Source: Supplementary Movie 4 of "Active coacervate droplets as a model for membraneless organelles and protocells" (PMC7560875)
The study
The authors build a cell-free model of membraneless organelles from RNA (poly-U) and a short synthetic peptide. A chemical fuel, EDC, converts the peptide into a more positively charged anhydride designed to bind RNA and form liquid droplets; the anhydride hydrolyses back to the precursor by itself while the fuel is used up. They study how this reaction cycle controls the droplets.

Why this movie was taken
It is one of several confocal time-lapses following droplets during the cycle. There are no cells. The sample is 23 mM peptide precursor and 4.1 mM poly-U after adding 25 mM EDC (movie description; the related figure legend says 20 mM). The signal is Cy3-A15, a dye-labelled strand hybridised to the poly-U, so it reports RNA; colours appear to run from black/blue (low) to yellow (high). Single panel; printed clock 00:00 to 03:07, apparently min:s, about 0.6 s per frame; the time since fuel addition at 00:00 is not given. Scale bar 5 µm. The black lower part of the last frame appears to be an incomplete scan.

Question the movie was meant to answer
How do the shape, number and RNA signal of the droplets behave over this part of the cycle?

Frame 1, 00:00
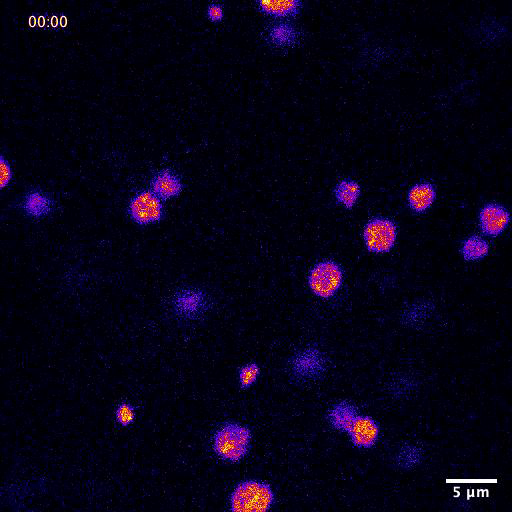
Poly-U, a polyanion, and a short cationic peptide make up this cell-free system, which condenses only while chemical energy is spent. EDC turns the precursor's acid groups into an anhydride, removing negative charge so that the peptide binds RNA more strongly. Many weak, multivalent contacts then pull both into an RNA-rich liquid, a complex coacervate. Water continually hydrolyses the anhydride back to precursor, so droplets should last only while activation keeps pace with this loss. The movie asks how they behave as that balance shifts.

At this moment the RNA is already phase-separated: Cy3-A15 is concentrated in scattered droplets, mostly about 2–4 µm across, and is near background in the solution between them. Enough activated peptide must therefore be present to hold the RNA together. Most larger droplets are close to round, as expected of a liquid with surface tension, and their RNA fills the interior without a clear hollow; the speckle is probably detector noise. Faint, diffuse droplets probably lie outside the focal plane, so dimness need not mean less RNA. Several pairs appear to touch but remain distinct, and may sit at different depths. One frame cannot tell whether droplets are growing, fusing or starting to dissolve.

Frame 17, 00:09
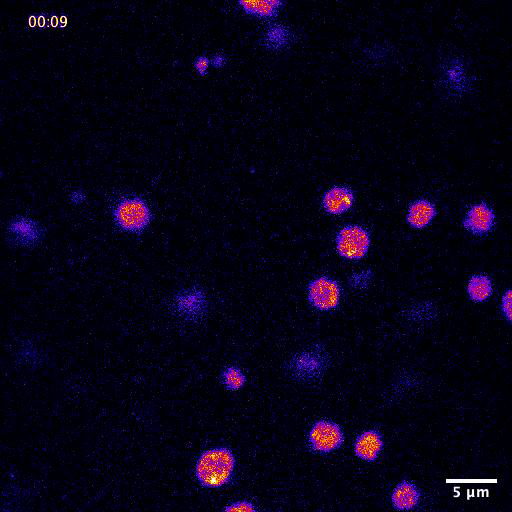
The droplets meet and turn about each other but do not fuse in these nine seconds. The clearest case is a left-hand pair, touching from the start, in which the upper partner dims, blurs and slides behind the other from about 00:04, leaving one round RNA body by 00:09. That body is about 3.0 µm wide, hardly more than the 2.9 µm of the larger partner, whereas pooling two such volumes should give roughly 3.5 µm. Its Cy3-A15 signal also falls back to about that of the larger droplet alone. The pair has therefore most likely tilted out of the imaging plane, so the disappearance of one member is no evidence of coalescence.

Other contacts are short-lived: the touching pairs at lower right and far right have separated, so their members had not coalesced or sat at different depths. Their dimmer members brightened, most likely by drifting into focus. A small droplet at lower left flickers and is lost, so leaving the focal plane is likelier than dissolution. Some faint droplets barely move, perhaps resting on a surface. Persistent RNA signal elsewhere shows no general dissolution yet.

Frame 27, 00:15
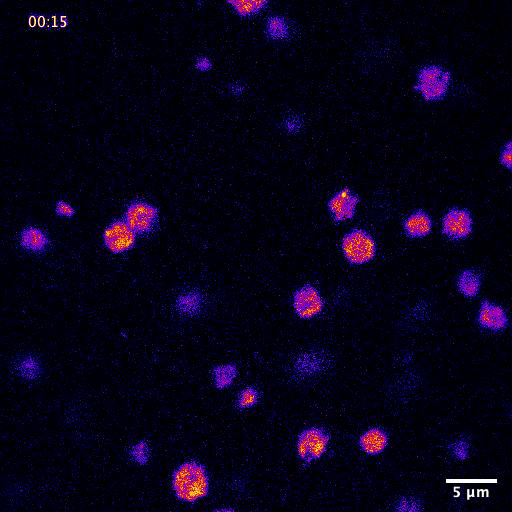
The left-hand droplets behave as a loosely joined pair that tumbles without merging. A second RNA-rich droplet emerges beside the visible one, on the side opposite to where its partner vanished, faint from about 00:10, then sharp and touching by 00:13. Each is about 3 µm wide, so splitting one droplet of that size could not supply both volumes. Most likely the partner passed above or below and has returned to focus, though a different droplet could have drifted in. They remain distinct at 00:15, so some 15 seconds of closeness has not visibly produced coalescence, although two low-viscosity droplets this small should round up within seconds of joining.

Several outlines turn lobed or angular, notably the upper droplet of the central pair, and the upper-right droplet shows small notches as it comes into focus. If real, this suggests a softer interface, perhaps because anhydride loss weakens RNA–peptide binding and lowers surface tension. The contours change between frames, however, so motion during scanning may contribute. Cy3-A15 remains concentrated inside droplets while others brighten from deeper planes, so there is still no general dissolution.

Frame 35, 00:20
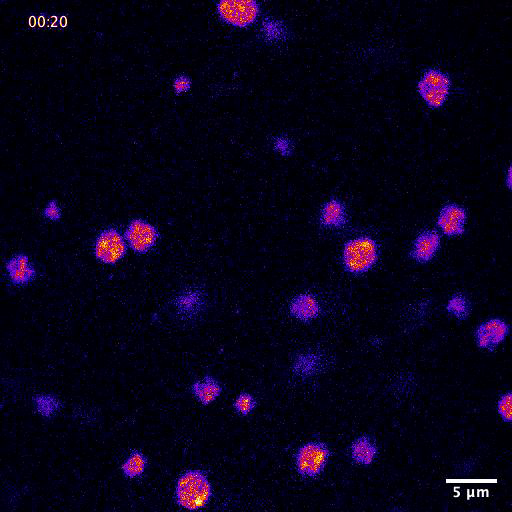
Over these five seconds the droplets mainly move and meet without coalescing. The left-hand pair touching at 00:15 comes apart by about 00:17, each member keeping a width close to 3 µm, then lies close again at 00:20 as two separate RNA bodies of similar size. Its contact is therefore weak and reversible. At right, two droplets drift together and nearly touch, still distinct. The partners may sit at different depths, or a solvent film or surface charge may delay merging.

Contours change quickly: the notched upper-right droplet becomes compact and brighter, then tapers, while the one at far right becomes indented. Such fluctuation weakens the case for progressive softening; tumbling, changing focal section or motion during scanning could explain it.

Small droplets travel up to about 3 µm, probably by Brownian motion plus flow, while two diffuse ones stay put, perhaps surface-bound. Dimming of some and brightening of others fits movement through the focal plane. RNA stays condensed, so peptide activation probably still suffices.

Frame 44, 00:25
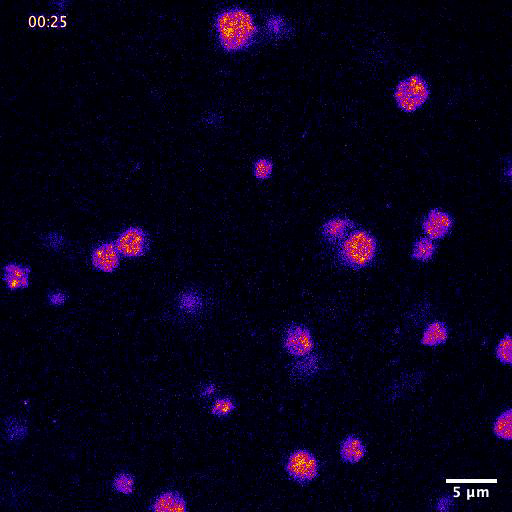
Droplets repeatedly come into contact over these five seconds, but none clearly merges. The left-hand pair touches, parts slightly and touches again; the right-hand pair stays in contact from about 00:24, and the central pair comes to overlap, yet each still shows two RNA bodies. A low-viscosity liquid pair this small would probably round up within seconds once joined, so a thin solvent film, surface charge or a depth offset may be holding them apart. At lower centre a small droplet overlaps a fading one, too ambiguous to call fusion.

One small droplet in the upper centre nearly disappears by 00:25, then sharpens and brightens within a frame or so. Regrowth that fast is unlikely, so it probably left the focal plane and returned. Many droplets share a downward drift, suggesting flow added to Brownian motion, while the two diffuse ones stay fixed, supporting surface attachment. RNA remains condensed, with no sign of net dissolution.

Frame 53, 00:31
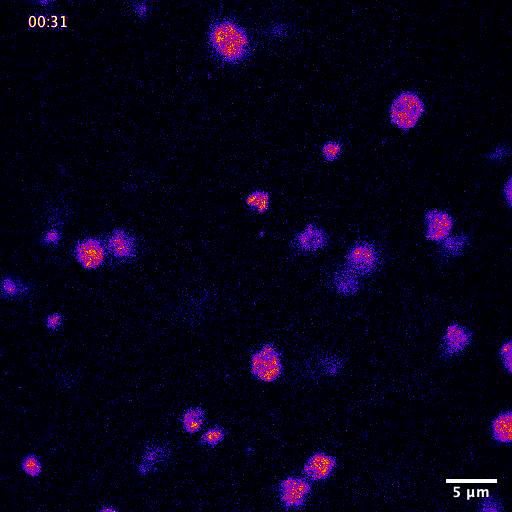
The droplets stay condensed but again meet without clearly merging, so whatever delays coalescence still operates. At right, the smaller partner swings around its neighbour while staying close, and the left-hand pair overlaps at about 00:30 yet shows two RNA bodies at 00:31. Another pair, at the bottom, comes into contact by 00:28 and remains distinct.

The large central droplet gains a diffuse lobe beneath it from 00:28, which becomes a separate RNA body by 00:30. This could be budding, if anhydride loss is destabilising the droplet, but no narrowing neck is seen, and a faint halo on that side at 00:25 suggests a second droplet emerging from another depth.

A small upper-central droplet vanishes by about 00:28, and one reappears lower down by 00:30, consistent with a trip out of focus, though its identity is uncertain. The two diffuse, immobile droplets fade together within about three seconds around 00:28–00:31, without shifting sideways, as several mobile droplets also dim. A common change of focal plane relative to a surface that holds them explains this better than dissolution of both at once, so surface attachment remains likely. Most other droplets keep their size and RNA.

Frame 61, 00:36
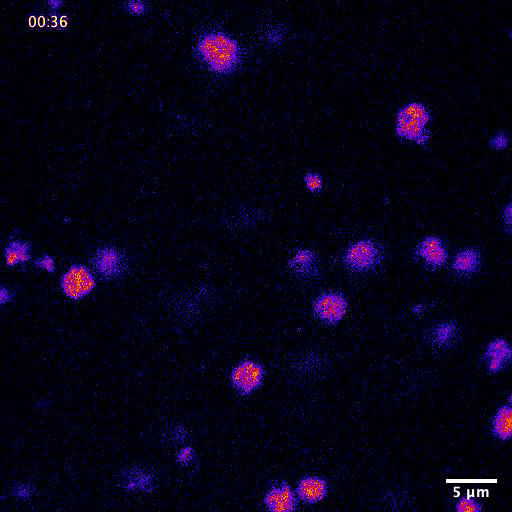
The droplets still persist without visible coalescence, and the suspected budding at the centre now looks wrong. The diffuse lobe seen at 00:31 sharpens by 00:33 into a round, RNA-rich droplet about as wide as its neighbour, which keeps its size and later brightens again. One droplet could not have supplied both volumes, so a second droplet most likely rose or sank into focus.

The lower-central droplet dims at 00:33 and recovers by 00:36, while one in the upper centre blurs within about two seconds and stays faint. Such rapid changes fit movement in depth better than RNA release and regain. The right-hand pair separates into two distinct bodies, so its contact was reversible or only apparent.

A small lobe appears under the upper-right droplet, looks almost detached at 00:35 and adjoins it at 00:36; a small neighbour, budding or fusion are all possible. RNA remains condensed, so activated peptide probably still suffices.

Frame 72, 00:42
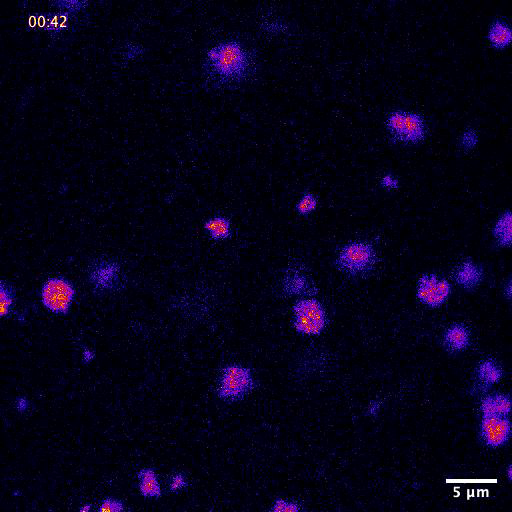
The RNA stays condensed, and the lobe beneath the upper-right droplet proves separable: it detaches by 00:37 and drifts to about 5 µm away by 00:42. No stretched neck is seen and the larger body does not clearly lose volume, so a small neighbour leaving fits at least as well as budding. The larger body then elongates around two RNA-bright centres, perhaps a second droplet overlapping it or a distorted, softer one.

At far right, two droplets press together by 00:41 and still show a boundary at 00:42, so contact again has not led to rounding up within that second or so. One member of the right-hand pair stays notched while moving away from its partner, possibly through tumbling or motion during scanning.

A faint haze in the upper middle sharpens into a compact RNA-rich droplet by 00:41, while the large upper-left droplet gains a smaller core and diffuse halo. These opposite changes suggest movement in depth, although partial RNA loss from the latter cannot be excluded.

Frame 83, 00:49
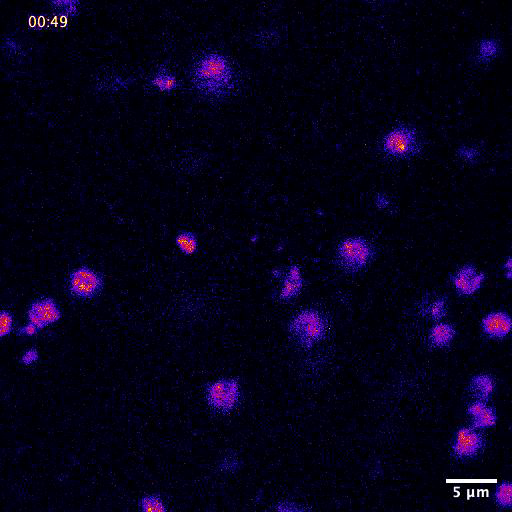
The droplets grow more irregular, and one loses most of its visible RNA, the strongest hint of breakdown so far. The notched right-hand droplet becomes angular, splits into two lobes by 00:46 and is a faint remnant by 00:49. Falling anhydride could weaken RNA–peptide binding until a droplet fragments, but leaving focus while tumbling would look similar, and no neck or set of fragments can be followed. Its upper neighbour also turns lobed, whereas nearby droplets stay compact, so this is not uniform dissolution.

The far-right pair overlaps until about 00:46, then lies as distinct bodies by 00:48, so even several seconds of apparent contact did not produce fusion. By contrast, the two-centred upper-right droplet becomes rounder around one RNA-bright core, by relaxation, coalescence or its partner changing depth.

At left, a diffuse droplet sharpens as its brighter neighbour briefly dims and recovers, fitting movement in depth. The central droplet's softened edge could be defocus or RNA loss.

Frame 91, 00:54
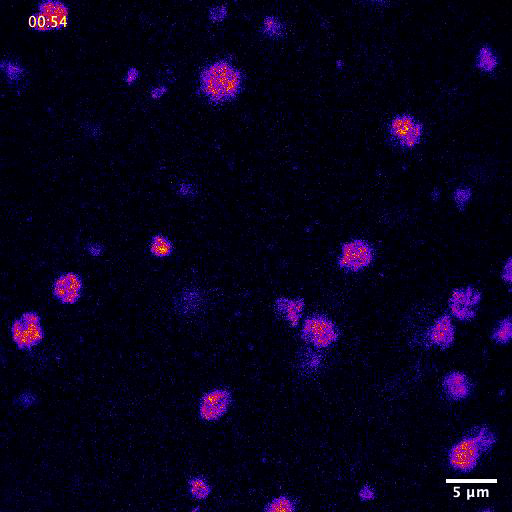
The condensed RNA recovers its sharpness in several doubtful droplets, so this interval shows no general dissolution. The large upper-left droplet regains a broad, bright RNA body by 00:51, and the central droplet sharpens as well. Such quick return argues against the RNA loss I had left open for both and points to movement in depth.

The suspected breakdown on the right stays unresolved: the remnant brightens slightly, then spreads into faint haze by 00:51 and does not recover. Its upper neighbour keeps a notch through successive frames and becomes multilobed by 00:54. That persistence makes scan distortion alone less likely. Weakened RNA–peptide binding could let solvent-rich gaps open as anhydride runs down, but a cluster of unfused droplets would look similar.

At lower right, two droplets press together and the upper one dims to an appendage by 00:54, while the lower elongates without clearly gaining volume. Fusion is possible, but sliding out of focus fits as well. In the upper left, a small droplet gives way to two specks around 00:53, perhaps fragmentation or a second arrival.

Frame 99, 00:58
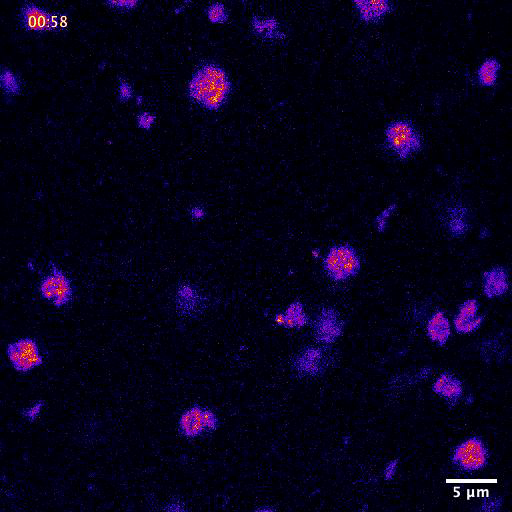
The droplet population now mixes compact, RNA-rich bodies with irregular ones, which hints at uneven breakdown more than at dissolution everywhere. The multilobed right-hand droplet does not scatter. Its lobes draw into a rounder body with a dim centre by 00:57, then open into a crescent at 00:58. A solvent-rich pocket forming as anhydride runs down could do this, but a tumbling cluster or flattened droplet would look alike.

A thin, bent body above it and to its left, in view from about 00:55, stays unrounded for seconds. Surface tension should quickly round a free liquid strand, so it may be a fragment, though motion during scanning can shear small objects.

The lower-centre droplet develops an unequal second lobe, without a visible neck or separation. At lower right, the appendage disappears by about 00:56 and its neighbour rounds up without obvious growth, leaving fusion or defocus open. A small, bright left-hand droplet vanishes within about a second, most likely out of focus.

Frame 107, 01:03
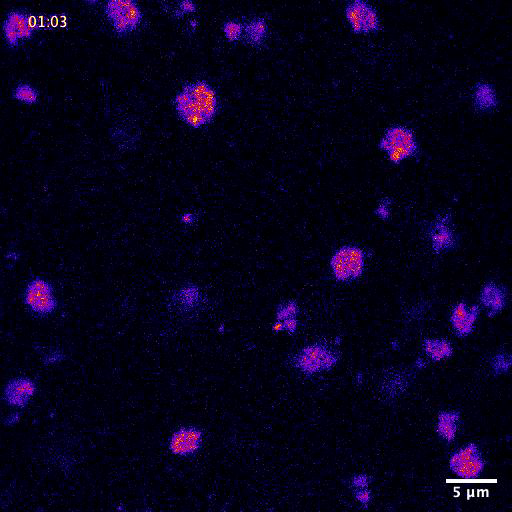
Two RNA droplets in the lower centre now come into contact, but fusion is not shown. The diffuse pair is bridged by about 00:59, and its joint outline shortens from about 6 to just under 4 µm by 01:03. Surface tension would shorten a fused body in this way, yet a touching pair turning out of the imaging plane would do the same, as the left-hand pair did at 00:04–00:13 before two droplets reappeared. The bridge alone cannot decide, because the two blurred outlines may simply overlap.

Nearby droplets become less regular. The crescent-shaped one stays notched and lobed, and it touches its upper neighbour at about 01:01 but parts by 01:03. The droplet to its lower left shrinks in outline, and the small cluster left of the touching pair divides into lobes. Persistent gaps suggest local weakening of RNA–peptide binding as anhydride falls, though tumbling clusters remain possible.

The unequal lobe on the bottom-centre droplet disappears without releasing a visible fragment, which weakens the case for budding there. The larger droplets remain RNA-rich.

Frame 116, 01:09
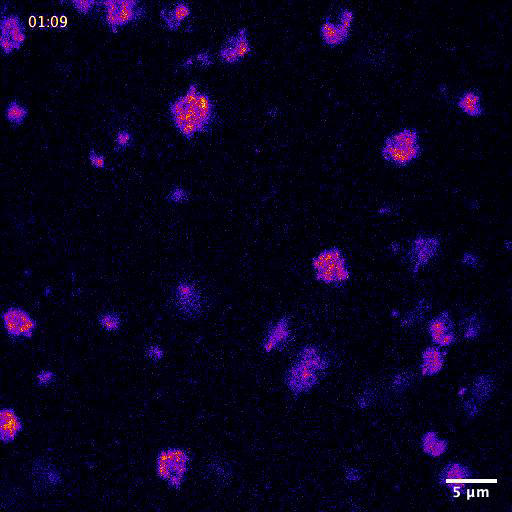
Shape irregularity is now reaching some of the larger RNA-rich droplets, which suggests weakening cohesion beyond the small, doubtful bodies. The large upper-central droplet carries a small bump by 01:08 that persists at 01:09, its central neighbour turns angular, and the upper-right one at the top edge opens into a notched, two-lobed form from about 01:07. Falling anhydride could loosen RNA–peptide binding and let solvent in, but tumbling clusters and scan distortion remain possible. Their interiors keep strong Cy3-A15 signal, so this is not wholesale RNA release.

The two lower-centre droplets in contact since 00:59 still behave as a pair: their joint outline becomes nearly round by 01:05, then lengthens along a new axis to about 5 µm, with two lobes, by 01:07 and stays so. A fused liquid droplet should stay round, so a rotating pair fits best.

The former crescent closes up and presses against its lower neighbour from about 01:08, still with a visible boundary. Near the upper left, haze resolves into two separating specks, which may be fragments or small droplets entering focus.

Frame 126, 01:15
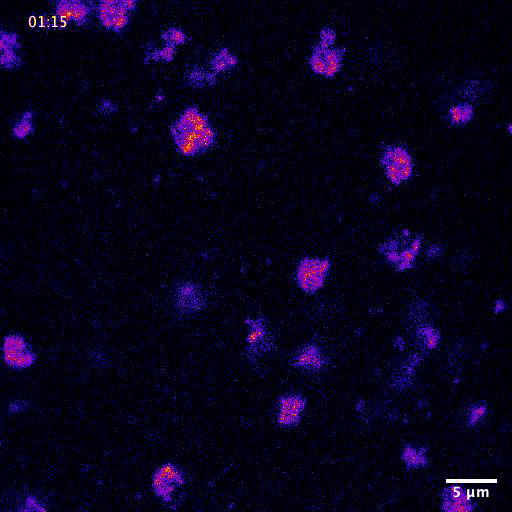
The condensed RNA is breaking into smaller, lobed bodies faster than it rounds up, the clearest sign yet that cohesion is weakening. The bottom-centre droplet opens a notch around 01:13 that deepens into a dim pocket. The upper-right one, notched and two-lobed since 01:07, now carries a small lobe joined by a narrow waist, a plausible bud that has not detached. The right-hand multilobed body resolves into bright pieces around a dim centre. Falling anhydride could let solvent open such gaps, although loosely stuck droplets would look alike.

Contacts still do not lead to fusion. The lower-centre pair comes apart from about 01:10, and its members lie about 5 µm apart by 01:15; no thin stretched neck is seen, so this is two touching droplets parting rather than one droplet dividing. The pressed pair on the right does not fuse either. Its lower member fades to haze by 01:12 and its upper member dims by 01:15, through dissolution or defocus. The large upper-central droplet loses its bump and stays RNA-rich.

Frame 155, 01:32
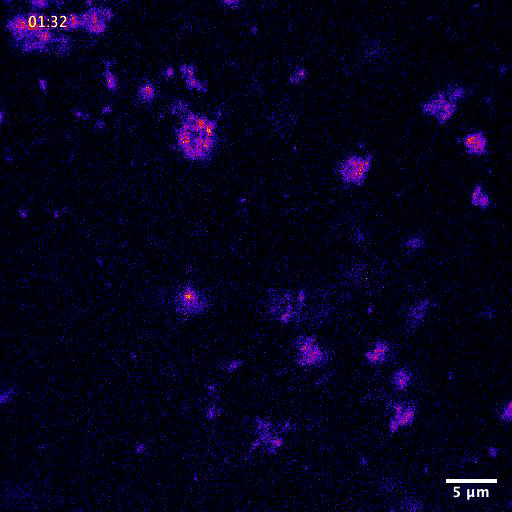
The condensed RNA is now being lost as well as reshaped: droplets at least 1.8 µm wide fall from about 15 to 11 while smaller bodies increase, as expected if hydrolysis is outpacing anhydride formation. One breakup can be followed. The lobe on the upper-right droplet narrows at its base, stands clear by about 01:20 and persists as a body about 1 µm wide. The larger remainder shrinks, resolves into two specks by 01:26 and fades. This droplet was a single notched body at 01:05, so fragmentation fits better than the parting of two touching droplets.

Others decay less clearly. The multilobed right-hand body narrows and is nearly gone by 01:24. The central droplet stays compact until about 01:26, then becomes diffuse haze with a few bright specks, and the lowest droplet beneath it turns ragged by 01:32. Defocus could dim any one of these, but focus alone would not explain so many ragged edges.

Loss is uneven. The large upper-central droplet keeps its width while its RNA becomes patchy around dim pockets, possibly solvent-filled vacuoles. The droplet to its right fades at 01:24 but recovers, so that was probably movement in depth. The diffuse left-of-centre droplet stays in place, consistent with surface attachment.

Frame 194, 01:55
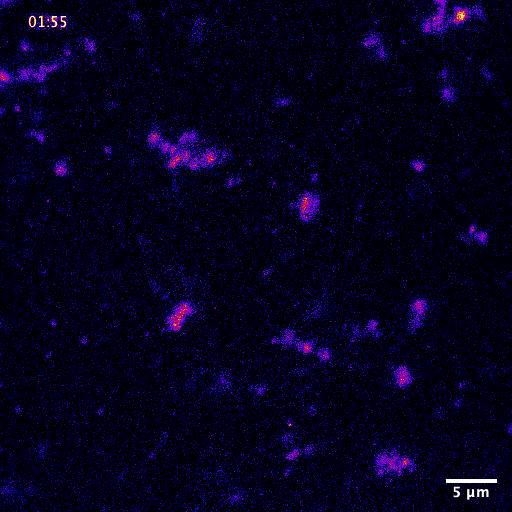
The condensed RNA is now breaking apart mainly by fragmentation, not by round droplets shrinking evenly. The large upper-central droplet, patchy at 01:32, turns angular by 01:44 and then spreads, without rounding up, into a connected string of RNA-rich clumps about 8 µm long, twice its former width. Its right-hand neighbour sheds material: it forks by 01:40, has small RNA bodies at its tail from about 01:42, trails a thin tail at 01:44 and 01:48, and ends as a smaller compact core.

Hydrolysis of anhydride probably removes RNA–peptide contacts faster than EDC restores them, leaving too little surface tension to round these bodies within seconds. The clumps may also be partly solid: in related peptide–poly-U droplets, fragments that outlive their parent were attributed to solid speckles of long poly-U (PMC13485242). Unravelling of loosely stuck clusters remains possible. The fragments keep strong Cy3-A15 signal, so breakup precedes full RNA release.

The left-of-centre droplet, in place at 01:32, becomes brighter and rod-like and shifts by about 2 µm, so part of it has come loose or another body has replaced it.

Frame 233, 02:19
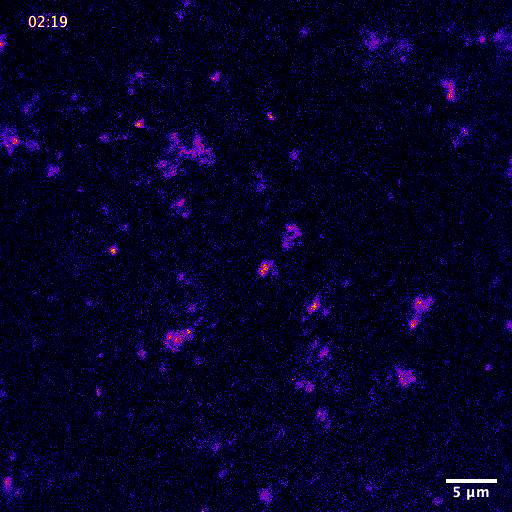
The remaining condensed RNA keeps coming apart into smaller bodies, and none of the larger ones regains a smooth, round outline. The lower-central chain of RNA-rich beads lengthens to about 8 µm by 02:00, opens gaps by 02:03, and is a scatter of separate pieces by 02:19. The droplet that shed material earlier becomes dimmer and lobed, while the bottom-right body splits and fades by about 02:11, through dissolution or loss of focus.

The large upper-central string gathers into a branched clump by 02:00, surrounds dim pockets at 02:07, then loosens into weaker, partly separate pieces from 02:15. Such flexing without rounding suggests that few RNA–peptide contacts remain, probably because anhydride is running out; a tumbling, loosely stuck cluster would look similar.

As these bodies lose signal, Cy3-A15 between them rises by about a third, consistent with RNA returning to solution or to fragments too small to resolve. Several small specks remain bright, so some RNA is still condensed. Several remnants at right stay in place while others drift, which favours surface attachment. The left-of-centre rod instead moves a few micrometres over this interval, so it is not firmly held.

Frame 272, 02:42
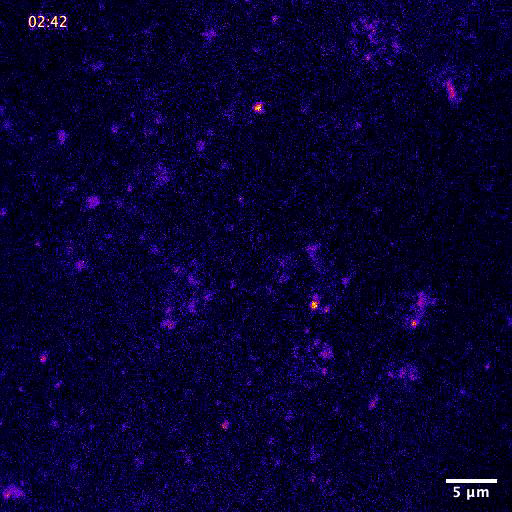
The condensed RNA is now dwindling to sparse specks and faint patches, so the system is close to losing its droplets altogether. The large branched clump splits into two loose strands by 02:22, scatters into separate RNA bodies by 02:27, and leaves only weak haze there at 02:42. The paired central bodies fade by about 02:27, and the lower-right one loosens into dim grains. With too little anhydride left, RNA–peptide contacts probably fail and poly-U returns to solution. Cy3-A15 signal between the bodies supports this: it has climbed gradually since about 00:50, fastest after 01:55, to roughly three times its starting level. A field-wide jump near 02:29, within about a second, is too sudden for dissolution and may be instrumental.

Loss remains uneven. A compact, rounded RNA body on the left is bright at 02:38 and dim by 02:42, too fast to separate dissolution from defocus. Several right-hand remnants stay fixed as mobile pieces drift past, strengthening the case for surface attachment; they thin or turn granular while keeping small RNA-bright cores. At upper right, diffuse bodies give way to a speckled patch about 5 µm wide, suggesting disassembly in place. A similar grainy patch marks the left-of-centre site where a diffuse droplet sat from the start.

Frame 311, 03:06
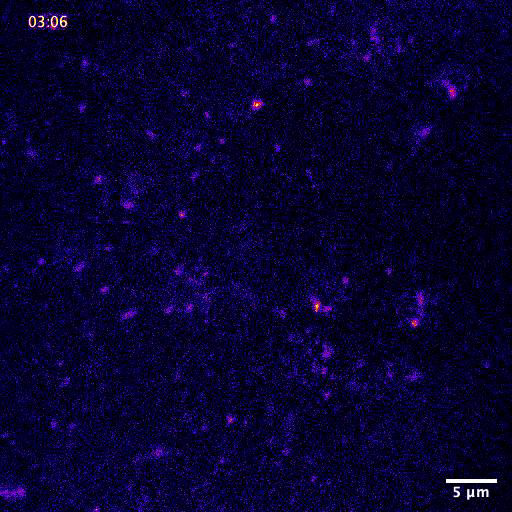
The system has lost its droplets as a liquid phase: nothing large or round re-forms, and what remains is small RNA bodies, mostly about 1 µm or less, plus thinning haze. Anhydride is probably too scarce to hold poly-U in a coacervate.

The fixed remnants decay slowly. The speckled upper-right patch thins to a few grains by 03:06, and the one at lower right mostly disperses from about 02:58, in place, which fits dissolution better than drift. Right-hand cores stay bright in Cy3-A15 and hold position to about 0.1–0.2 µm, so surface contact or residual RNA–peptide binding may be delaying release. The upper-central speck also stays bright but wanders by about 0.3 µm, as if loosely tethered.

Mobile pieces come and go within seconds. The left-hand body that dimmed at 02:42 is bright again at 02:46, so that dimming was probably defocus. Elongated pieces beside it are no longer recognisable by 02:50, through drift or disintegration. The signal between the bodies, having climbed until the previous note, now levels off while the condensed signal still declines slowly, as expected when little RNA is left to release. Dissolution is nearly but not fully complete.

